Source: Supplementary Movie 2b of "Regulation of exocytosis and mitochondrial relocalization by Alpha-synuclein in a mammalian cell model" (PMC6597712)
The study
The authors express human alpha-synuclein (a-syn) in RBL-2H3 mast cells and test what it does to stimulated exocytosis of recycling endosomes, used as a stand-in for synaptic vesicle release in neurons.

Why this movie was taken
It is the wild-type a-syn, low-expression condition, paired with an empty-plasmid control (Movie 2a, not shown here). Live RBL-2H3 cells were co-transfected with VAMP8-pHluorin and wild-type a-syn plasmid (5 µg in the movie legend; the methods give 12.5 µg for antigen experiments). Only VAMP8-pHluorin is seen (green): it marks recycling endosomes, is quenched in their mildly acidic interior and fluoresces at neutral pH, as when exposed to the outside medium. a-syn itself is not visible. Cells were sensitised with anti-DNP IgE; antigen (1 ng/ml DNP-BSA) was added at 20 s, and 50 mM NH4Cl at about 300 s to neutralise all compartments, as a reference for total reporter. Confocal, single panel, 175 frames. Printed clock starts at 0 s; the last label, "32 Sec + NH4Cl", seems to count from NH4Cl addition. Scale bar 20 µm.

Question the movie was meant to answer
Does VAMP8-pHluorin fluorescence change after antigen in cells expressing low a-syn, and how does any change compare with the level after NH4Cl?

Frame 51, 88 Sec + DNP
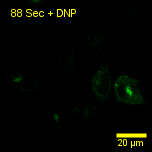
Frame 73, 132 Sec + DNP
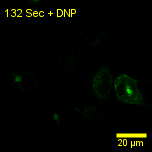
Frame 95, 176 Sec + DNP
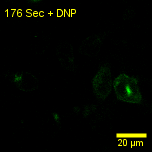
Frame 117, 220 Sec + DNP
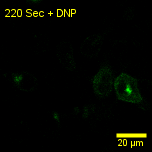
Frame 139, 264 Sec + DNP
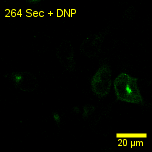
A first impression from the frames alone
Fixed, recurring edge puncta occur in several cells, not only in the bright cell. Seen: the notes follow edge puncta only in the bright cell. The sheets also show a punctum at the neighbour's apex in almost the same place at about 76, 86, 88, 96 and 106 s after antigen. Less regular spots lie along its upper-left edge at about 26, 88, 106 and 126 s. The upper faint cell is otherwise near the noise, yet it shows a point-like spot at one fixed place at about 86, 96, 156, 166, 186 and 264 s. None brightens the nearby membrane. Inference: fixed edge sites holding briefly near-neutral VAMP8 may be a general property of these cells. Possible causes are repeated transient (kiss-and-run) opening with fast re-acidification, a docked endosome whose pH fluctuates, or a retained surface VAMP8 cluster. If these are transient openings, release may be stalled at pore expansion rather than absent. In other secretory systems α-synuclein has been reported to affect fusion-pore behaviour, so the idea is worth testing. Many spots are only a few pixels wide and near the noise, so confidence is low.

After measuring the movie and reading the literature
Fixed bright dots in several cells, also controls
Tiny bright dots recur at fixed places in four of five clearly visible alpha-synuclein cells in one movie, but control cells without alpha-synuclein show similar dots before they respond to antigen, and coarse pixels make even steady dots seem to blink, so the dots are not evidence of stalled release.

The deciding test for pore opening, brief external acid in fast TIRF, cannot be run on these files. What can be tested is whether the spots recur, where, and whether controls have them.

They recur. Sites brighter than simulated noise lie in four of five clearly visible a-synuclein cells. The upper faint cell has a point that lights in every cited frame (44-92, against about 20); it scores 106 hits, where noise gave at most 12 at edges. The neighbour's apex scores 56 and is bright in runs, including a few seconds after antigen. Its upper-left edge passes only early. So the observation is right, with two corrections: interior sites recur too, and numbers do not rise after antigen (21, then 15, in equal windows).

They are not tied to a-synuclein. The empty-plasmid movie has 48 such sites in nine frames before antigen, against 19 here; after its photons are thinned to a third it has 17. I therefore claim similarity, not excess. Those control cells later release strongly, so the spots do not mark blocked release.

Why do they blink? In sharper TIRF images of a low a-synuclein cell, the three brightest fixed puncta stay on before stimulation (CV 0.06-0.15). When I sampled these same puncta at points 0.6 um apart, as the confocal pixels may do, they appeared to blink (median CV 0.23-0.36, up to 0.57). The upper spot has a shot-corrected CV of 0.49, above those medians, and its brightness does not follow the cell's y drift (r 0.03; x, 0.54). So sampling and motion can explain much, perhaps not all, of the flicker; in-place pH change or focus change remains open. Other TIRF puncta do vary or appear. Flicker was not smaller after NH4Cl, but brighter endosomes confound that.

Pore flicker is least supported. The authors' bafilomycin test indicates little re-acidification on this time scale. Reopening of endosomal carriers is known in neurons, with membrane spread and slow re-acidification. In vitro, a-synuclein enlarges pores.

The source's Fig 2 already shows resting puncta in all conditions; Figs 3, 5 and 8 give no single-punctum data; its event count takes spreading flashes only. I could not see the images of Supplementary Figs 3 and 11.

Seen: fixed recurring puncta in one a-synuclein movie and its control. Inferred: resting, partly fluorescent endosomes or clusters. Not shown: any pore.

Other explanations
1. Repeated transient pore opening with fast re-acidification: about 7%. For: fixed site, excess variance. Against: present in the control before antigen; no rise after antigen; interior sites recur too; the source's bafilomycin test argues for little re-acidification on this time scale; slow re-acidification in neurons. The needed test, brief external acid or much faster TIRF, cannot be run on these files.
2. Docked endosome with fluctuating pH: about 14%. The residual flicker above the sampling medians leaves room; TIRF site (65,265) varies in place (CV 0.30-0.32). Cannot be separated from z motion.
3. Surface VAMP8 cluster of constant brightness: about 12%; needs acid quench.
4. Noise or defective pixel: under 2%; rejected by the null and by movement of the peak pixel.

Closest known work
Nearest opened: PMC4217495. In neurons, 12-19% of persistent pHluorin-receptor fusion events are followed by a second at the same place, read as pore closing and reopening. Same: fixed reused sites of endosomal carriers. Different: 10 Hz TIRF, bafilomycin and dual-colour tests, membrane spread, and persistent events reported absent in heterologous cells. PMC6597712 (source, opened): same cells, resting puncta visible in Fig 2. PMC8326570 (opened, passages): a-syn enlarges and prolongs fusion pores in vitro, opposite to stalled expansion. PMC10242118: search opening only. Jullie et al. 2014 and Logan et al. 2017: known only as cited. Left as new: only the count of recurring VAMP8-pHluorin sites in these movies; the mechanism is not new and not shown.

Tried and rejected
Chance recurrence (rejected). Edge-only pattern (rejected: interior sites too). Antigen dependence (no rise). 'More sites in control': not kept; thinned to 1/3 the control gives 17 sites in 9 frames versus 19 here, though still 46-51 in 42 frames versus 21, and the cells are of different size and brightness. Sub-pixel drift of the cell as sole cause of the upper spot's blinking: not supported in y (r 0.03), partial in x. NH4Cl brightness at the spot: uninformative because nearby endosomes light up. Whole-field registration misleads for the upper cell, which moves less than the bright cell; per-object drift was used.

